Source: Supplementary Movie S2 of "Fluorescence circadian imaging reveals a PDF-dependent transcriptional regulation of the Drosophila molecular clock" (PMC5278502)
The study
The authors build fluorescent reporters of the Drosophila molecular clock and use them to follow single clock neurons live in larval brain explants and in cultured neurons.

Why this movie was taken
It tests whether the PER protein reporter can be followed in a living explant. A third-instar larval brain, from a larva kept in light-dark cycles, was dissected at ZT11, cultured and imaged in constant darkness, without drugs. Per the paper's methods, such recordings start at ZT18. PER-TDT is part of PER fused to tandem Tomato. The LNv clock neurons are labelled with membrane mCD8::Venus (gal1118 driver). Left: PER-TDT magenta, Venus green; the arrow marks the LNvs. Middle: PER-TDT alone as a blue gradient (lighter presumably higher). Right: magnified 3D view of the LNvs, made because glial cells, mainly at the brain surface, can also carry PER-TDT; its colour bar runs from blue (low) to red (high), and green is presumably Venus. Confocal stacks every 3 h, 0 to 48 h. Scale bar 20 µm (right panel only).

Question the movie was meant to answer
Does the PER-TDT signal in the LNvs of a cultured brain change over two days, and if so, with what time pattern?

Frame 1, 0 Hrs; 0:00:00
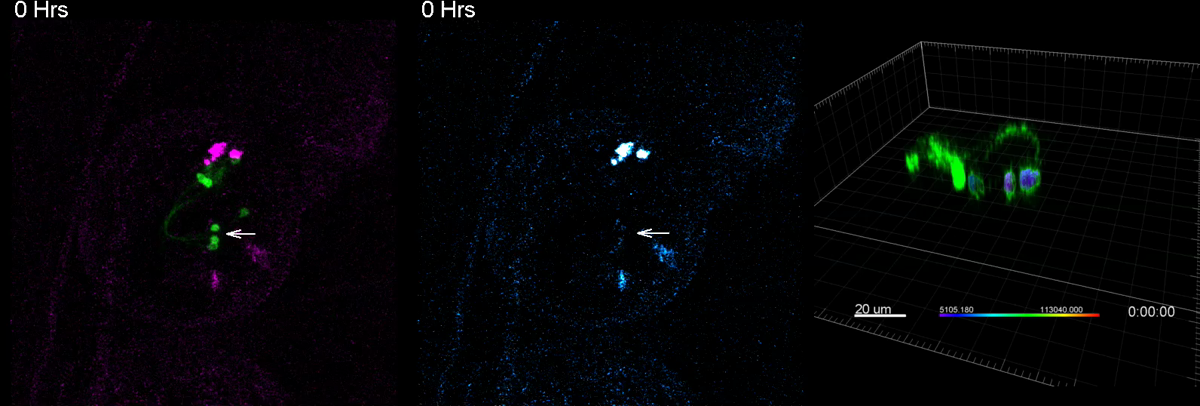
The larval LNvs are a small set of pacemaker neurons, five per hemisphere (PMC5643464), each running its own molecular clock. In other work, CLOCK/CYCLE switches on *per* and *tim*; PER builds up during the night with TIM's help, enters the nucleus and represses CLOCK/CYCLE. Phosphorylation then drives PER's destruction, allowing a new round. Light resets this loop by degrading TIM, so constant darkness asks whether the dissected brain's LNvs can cycle unaided. PER-TDT reports the abundance of tagged PER, with some lag because the fluorophore must mature; Venus marks membranes and identifies the neurons.

At 0 h, about ZT18, the LNvs hold very little PER-TDT. Venus labels four likely LNv somata: an upper one and a touching lower pair at the arrow, and a dimmer one set apart. Each shows only faint reporter specks. The 3D view draws three low-signal objects for these four cells, because the lower pair is fused into one. This would fit PER still accumulating mid-night, though one time point cannot show direction, and neither view can separate nucleus from cytoplasm. A Venus-labelled process arcs from the somata toward another Venus-positive group, consistent with an intact LNv projection. The most intense PER-TDT lies beside that group, largely outside Venus, and weaker patches flank the LNvs; these may be glia or, beside the projection's target, dorsal clock neurons. Whole-brain brightness therefore cannot stand in for the LNv clock.

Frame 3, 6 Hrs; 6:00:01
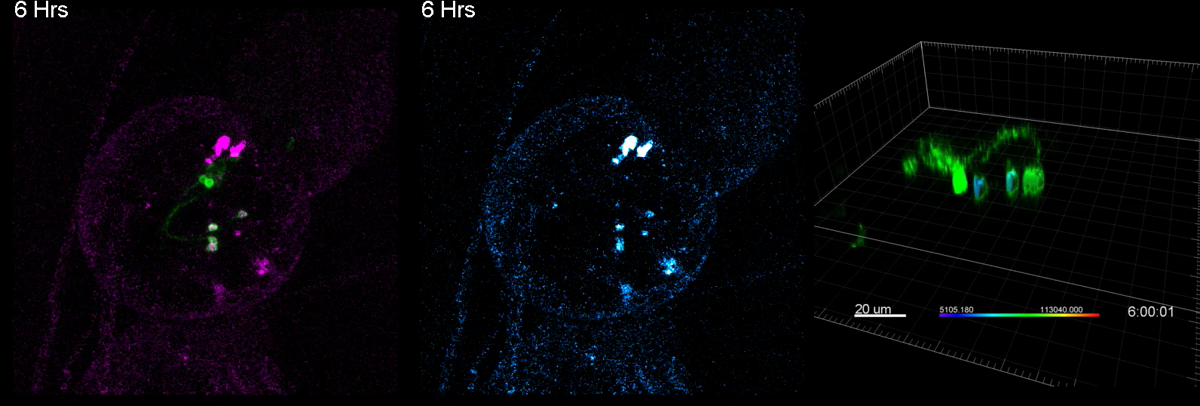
The LNvs are accumulating PER through late subjective night, which settles the direction the first time point left open. PER-TDT climbs in all four Venus-labelled somata at each 3 h step, about fivefold overall, from scattered specks to compact spots by about CT0. The cell set apart gains signal too, but remains the weakest. In the 3D view the upper cell and the fused lower pair move up the scale together. The pair leads partly because it is two cells: the scale, which runs to about 113,000, probably sums signal over each object, as in the group's later work (PMC5643464).

With no light cue, the rise fits translation of *per* transcripts made earlier in the night, with TIM slowing PER turnover. In other work PER accumulates through the night and is degraded in the early morning (PMC3413713), and tdTomato maturation probably delays the visible rise. PER-TDT lies inside the Venus outlines, but without a nuclear marker its entry into the nucleus cannot be judged.

Background rises somewhat, but one patch flanking the LNvs weakens while another strengthens, arguing against a uniform imaging change. The most intense cluster is saturated and uninformative.

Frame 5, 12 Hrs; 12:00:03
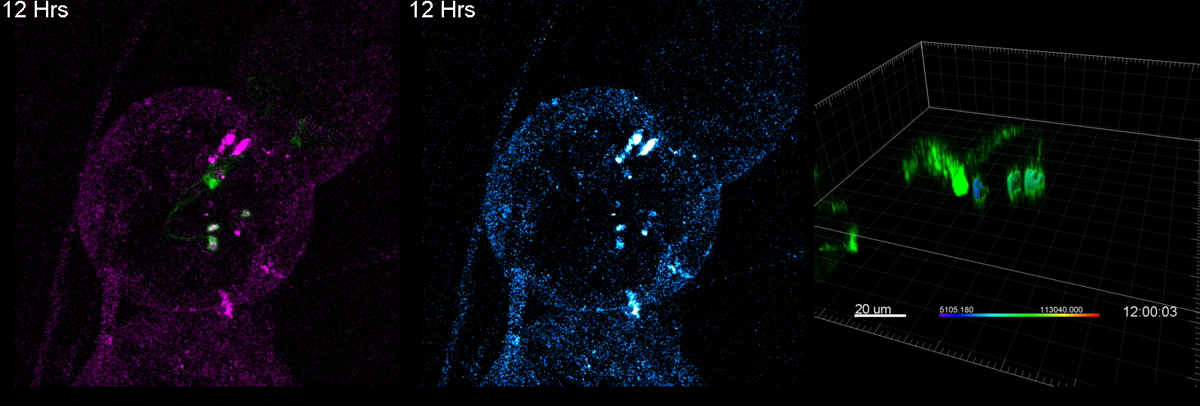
The LNvs reach an early-day PER high and most of them then turn toward net loss. The lower pair, drawn as one object in 3D, climbs into the high range at 9 h (about CT3) and falls by nearly half by 12 h (about CT6); its two somata also dim in the reporter channel, so the drop is not only a 3D effect. Its height above the other cells is exaggerated because two cells are probably summed. The cell set apart, always the weakest, loses about a quarter of its reporter signal after 9 h. The upper soma gains to 9 h and then changes little, so timing and amplitude differ between cells.

Nuclear PER has probably shut down *per* transcription by now, while DOUBLETIME phosphorylation sends existing PER to the proteasome, as known from other work. Bleaching is a weaker explanation, because background keeps rising, the upper soma holds its signal, and a possibly glial patch at the lobe edge brightens by 9 h and stays bright. A second rise is still needed to show cycling.

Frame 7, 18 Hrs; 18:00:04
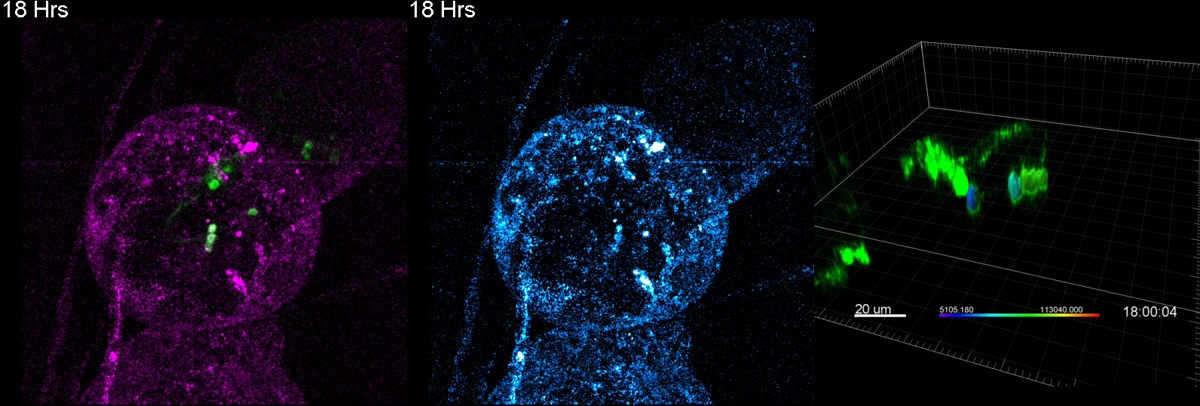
The LNvs pass through the second half of the subjective day with lower PER in most cells, but they reach it at different times. The cell set apart keeps dimming and by 18 h (about CT12) holds roughly half its early-day signal, scarcely above its surroundings. The upper soma rises at 15 h, in both the reporter channel and the 3D view, and only then loses about 40% by 18 h. The lower pair, which fell earlier, stays below its 9 h high and even regains a little in 3D by 18 h. The trough is therefore staggered, and PER does not return to the 0 h level in any cell.

This fits continued PER degradation while new synthesis stays low; relief of CLOCK/CYCLE repression would come next, but is not reported here. Part of the 15 h rise may be optical, because Venus brightens in the same somata as the lobe shifts. The later loss is not, since Venus stays bright and the cells remain in place.

Granular surface signal, possibly glial, spreads as these neurons dim, while the intense cluster beside the projection's target shrinks. Neither bleaching nor a general gain in brightness alone explains both.

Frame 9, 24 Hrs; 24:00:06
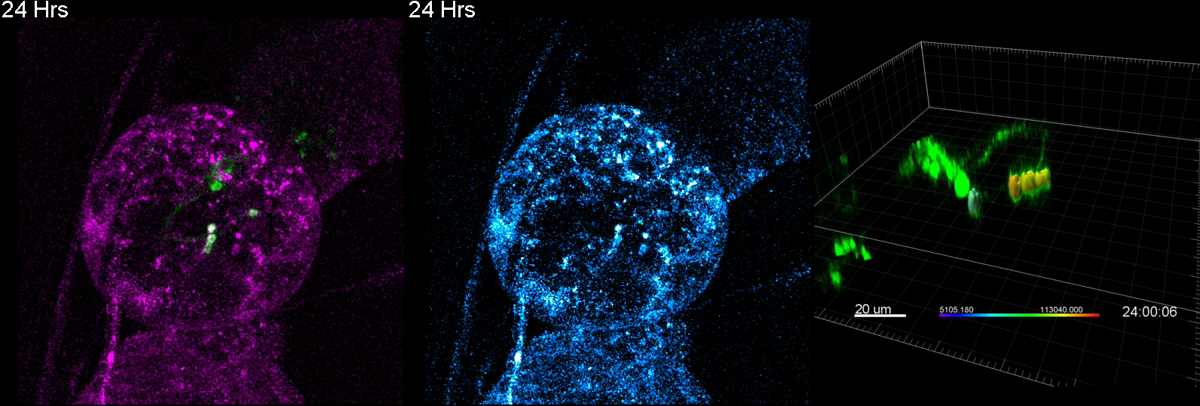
The LNvs are starting a second round of PER accumulation without any light cue, the upswing a self-sustained clock needs. In the 3D view, the upper cell and the fused lower pair sit in the middle range at 21 h (about CT15), then climb together into the high range by 24 h (about CT18). In the reporter channel the upper soma recovers by 21 h, although a Venus-negative spot lying against it then adds to its brightness, and the lower pair rises by 24 h while staying fainter per cell. The cell set apart also turns upward, roughly doubling from its 18 h low by 21 h, but stays well below the others.

Probably, PER loss has released CLOCK/CYCLE, and new *per* and *tim* transcripts are now being translated, with TIM protecting the new PER. The signal is more than fivefold that at 0 h, one day earlier in phase, so the second rise may be earlier or larger, or tagged protein may persist from the first.

Surface and background signal also grow, but Venus in these somata has risen less than twofold since 0 h, so better visibility cannot account for the gain alone. A possibly glial patch at the lobe edge fades and the once-intense cluster beside the projection's target largely disappears, also arguing against a uniform increase. The next decline will test whether this is a cycle or upward drift.

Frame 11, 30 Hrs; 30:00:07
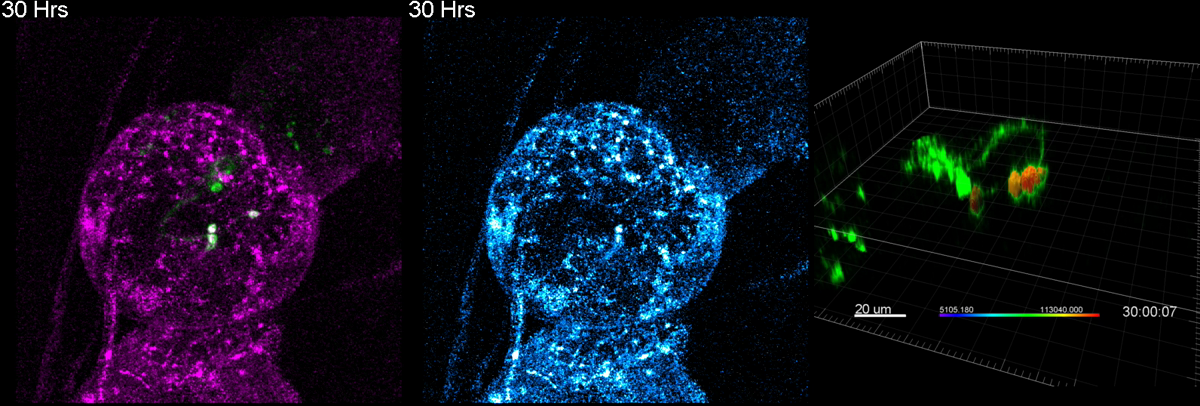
The LNvs keep accumulating PER through late subjective night, and the lagging cell now joins the second rise. The cell set apart roughly doubles its reporter signal from 24 to 30 h (about CT0); in the 3D view it jumps into the high range by 27 h (about CT21) and stays there. The upper soma and the lower pair climb more gradually to a similar 3D level, and within the pair the upper member brightens most by 30 h. Because the pair is still one 3D object, each of its cells probably holds less PER than that level suggests.

New PER synthesis probably still outpaces degradation, with TIM slowing turnover. The cells may be keeping different phases, or the late cell may have restarted from a lower PER level; coupling cannot be judged here.

PER is rising at the same subjective time as on the first day, but the 3D signal is higher. Brighter surface and nerve-cord signal could contribute to that difference, although a compact Venus-negative spot beside the LNvs loses about half its signal. Drift remains possible until these neurons decline again.

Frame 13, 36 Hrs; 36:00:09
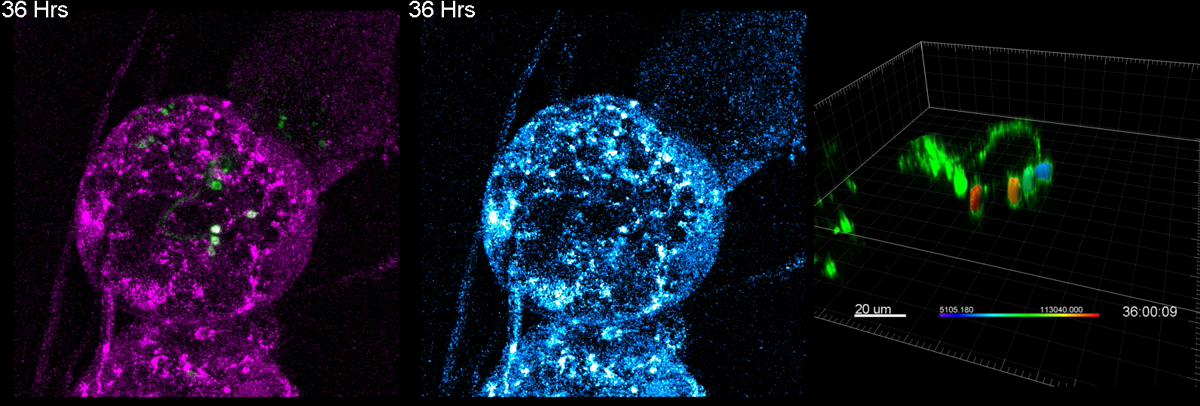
The LNvs begin an uneven second PER decline in the early subjective day, clear in only one cell. In the reporter channel, the upper member of the lower pair loses nearly half its signal at the centre of its soma from 30 to 36 h (about CT6), while the upper soma stays bright and the cell set apart eases only slightly. The lowest soma is increasingly obscured by surrounding signal. Venus persists in all four.

The 3D view appears to show two cells plunging at 36 h, but that is when the lower pair, until then one object sharing one value, is first drawn as two. Together the two carry about as much signal as the fused object did at 33 h, so splitting a probable sum explains most of the apparent drop. The fused object had eased modestly from 30 to 33 h (about CT3). The upper cell and the cell set apart stay near the top.

Probably, PER degradation outpaces synthesis in the one falling cell, at the phase when the first day's decline also began. A roughly daily rhythm is plausible for that neuron, but there is no shared fall yet, and 3 h sampling cannot fix a period. Surface signal, possibly glial, continues to grow, so bleaching or general dimming cannot readily explain this cell's loss.

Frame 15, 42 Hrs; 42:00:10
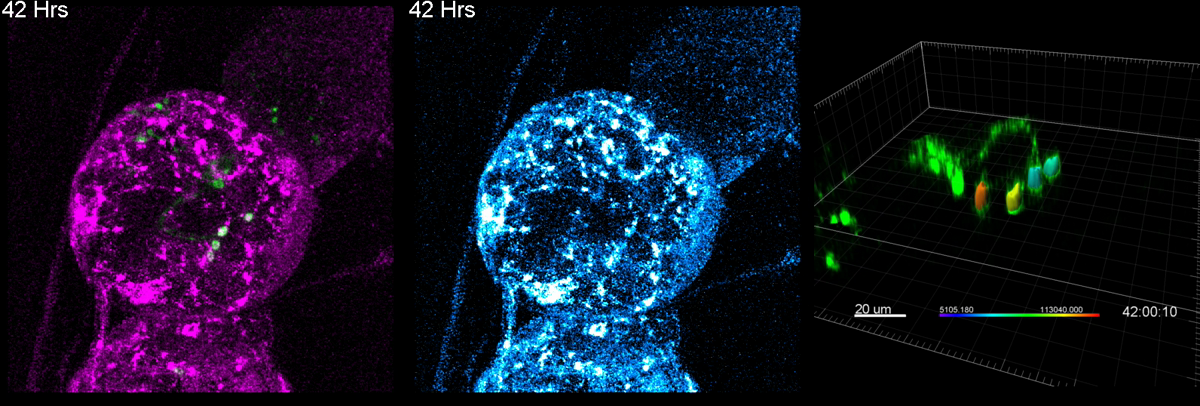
The LNvs are not completing a shared PER decline: by about CT12 none has returned to its first-day trough. The upper soma stays bright in the reporter channel and the cell set apart eases only a little, and each holds far more PER-TDT than at this phase on day one. The upper member of the lower pair remains at its reduced level. In the 3D view, the upper cell rises to the top at 39 h (about CT9) before falling to the upper-middle range at 42 h, while the cell set apart dips and partly recovers. The two cells of the lower pair, now separate objects, sit at similar low-to-middle values; together they still nearly match the fused object before it split, so their low positions do not by themselves show lost PER.

PER degradation is probably slower or later than on day one, giving damped rhythms, drifting phases or both. Surface clusters, possibly glial, keep intensifying and overlap the lowest soma, so they could inflate neuronal values there. The second trough is therefore less convincing than the first, and the small 3 h reversals are probably not extra cycles.

The somata also shift, the upper one moving away from the lower pair toward the cell set apart, so slow movement or deformation of the explant accompanies these changes.

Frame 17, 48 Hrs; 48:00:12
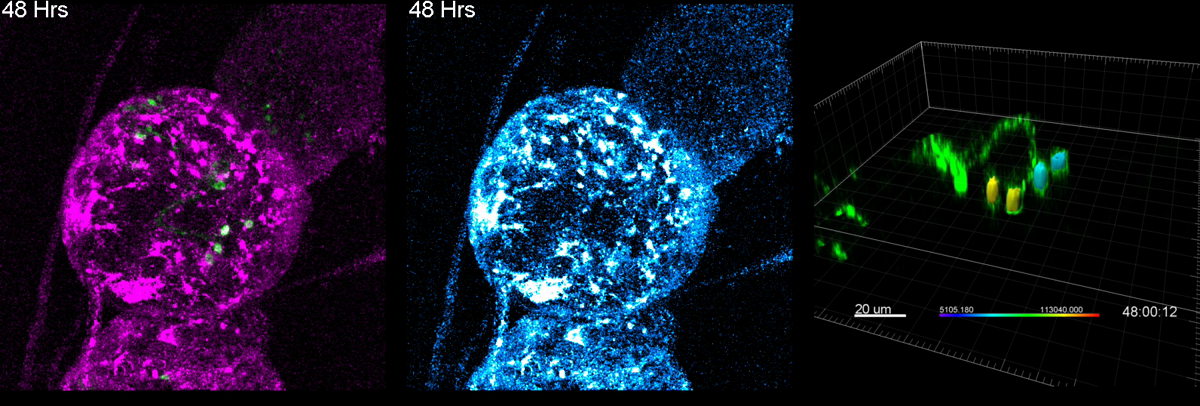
The LNvs end the recording without the shared PER upswing seen at this subjective time (about CT18) one day earlier. In the 3D view, the upper cell remains high and the two separated cells of the lower pair drift slightly down. The cell set apart drops from high to mid-range at 45 h (about CT15) and climbs partly back by 48 h. That could be a shallow trough and restart, but the reporter channel shows only a small dip and rebound, and a one-sample change could equally be measurement error. The upper soma keeps its signal at 45 h and loses about a fifth by 48 h, so it does not show renewed accumulation either. The lowest soma is now embedded in bright surrounding signal and cannot be read reliably.

Venus still outlines the somata and projection, arguing against overt degeneration. Probably, PER synthesis and degradation now nearly balance in each neuron, through damping, drifting phase or both; culture stress could contribute. Overall, this explant supports one clear PER rise, a staggered fall and a second rise without light, with a second decline that is shallow and clear in only one cell, not two clean, synchronous 24 h cycles.

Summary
LNv clock neurons time the day by making PER, which represses its own transcription until it is degraded; in other work TIM protects PER and DOUBLETIME promotes its destruction. PER-TDT reports PER abundance, with a maturation lag, not transcription. In this explant, kept in darkness, PER was very low in four Venus-labelled LNv somata at 0 h (about ZT18), rose about fivefold by 6 h (about CT0) and reached an early-day high at about 9 h in most of them. The fall was staggered: the lower pair dropped by 12 h, while the upper soma and the cell set apart reached their lows at about 18 h, still above the 0 h level. A second rise followed by 24 h, with the cell set apart lagging until 27–30 h. After 30 h one cell of the lower pair lost nearly half its signal, but the upper soma stayed high and the cell set apart eased only slowly, with no shared third rise by 48 h. Venus kept outlining somata and projection, so overt degeneration is unlikely. Renewed synthesis after PER loss probably drove the second rise, with damping or phase drift afterwards. Surface signal, possibly glial, grew throughout.

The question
The movie answers partly. PER-TDT in the LNvs clearly changes: it rises from 0 to 9 h, falls cell by cell to lows between 12 and 21 h, and rises again to a high at about 30 h, roughly a day after the first. The second decline is shallow and clear in only one cell. The 3D view seems to show two cells plunging at 36 h, but the pair was one object until then and the scale probably sums signal per object (as in PMC5643464); the two parts together nearly equal the earlier value. This supports roughly one daily cycle plus a second rise, with weak evidence for a second fall. One explant, 3 h sampling, brighter surroundings, a lobe shift at 15 h that also brightened Venus, and the changing 3D objects (three until 33 h, four from 36 h) prevent a reliable period or amplitude.

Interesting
1. Individual LNvs differ: the upper soma peaked again at 15 h and then stayed high from 21 h, the cell set apart lagged at 24 h, and one of the lower pair fell alone by 36 h. This could mean weak coupling or cell subtypes. In dispersed larval clock neurons only about 13% have circadian PER-TDT rhythms (PMC5643464), so contact with the network probably matters. Moderately sure of the differences, unsure of the cause. Test with denser sampling, one fixed 3D object per cell, nuclear tracking and PDF-receptor mutants.

2. PER-TDT outside the LNvs is not uniform. Surface signal spreads from about 15 h and intensifies to 48 h without an obvious daily fall, yet the initially most intense cluster, beside the projection's target, largely disappears between about 12 and 24 h, and a compact Venus-negative spot beside the LNvs brightens to about 12–24 h and halves by 30 h. Glia, unlabelled clock neurons, autofluorescence or trapped fluorophore could be involved. Sure of the changes, not their sources. Test with glial and clock-neuron nuclear markers, brains lacking the reporter, and PER antibody staining.

3. LNv signal at 24 h is more than fivefold that at 0 h, one day earlier in phase, while Venus rose less than twofold. PER synthesis may be higher or earlier without light, or tagged protein may persist. Fairly sure of the increase, unsure of the cause, because background also rises. Test by staining native PER at both times and measuring reporter half-life with cycloheximide.

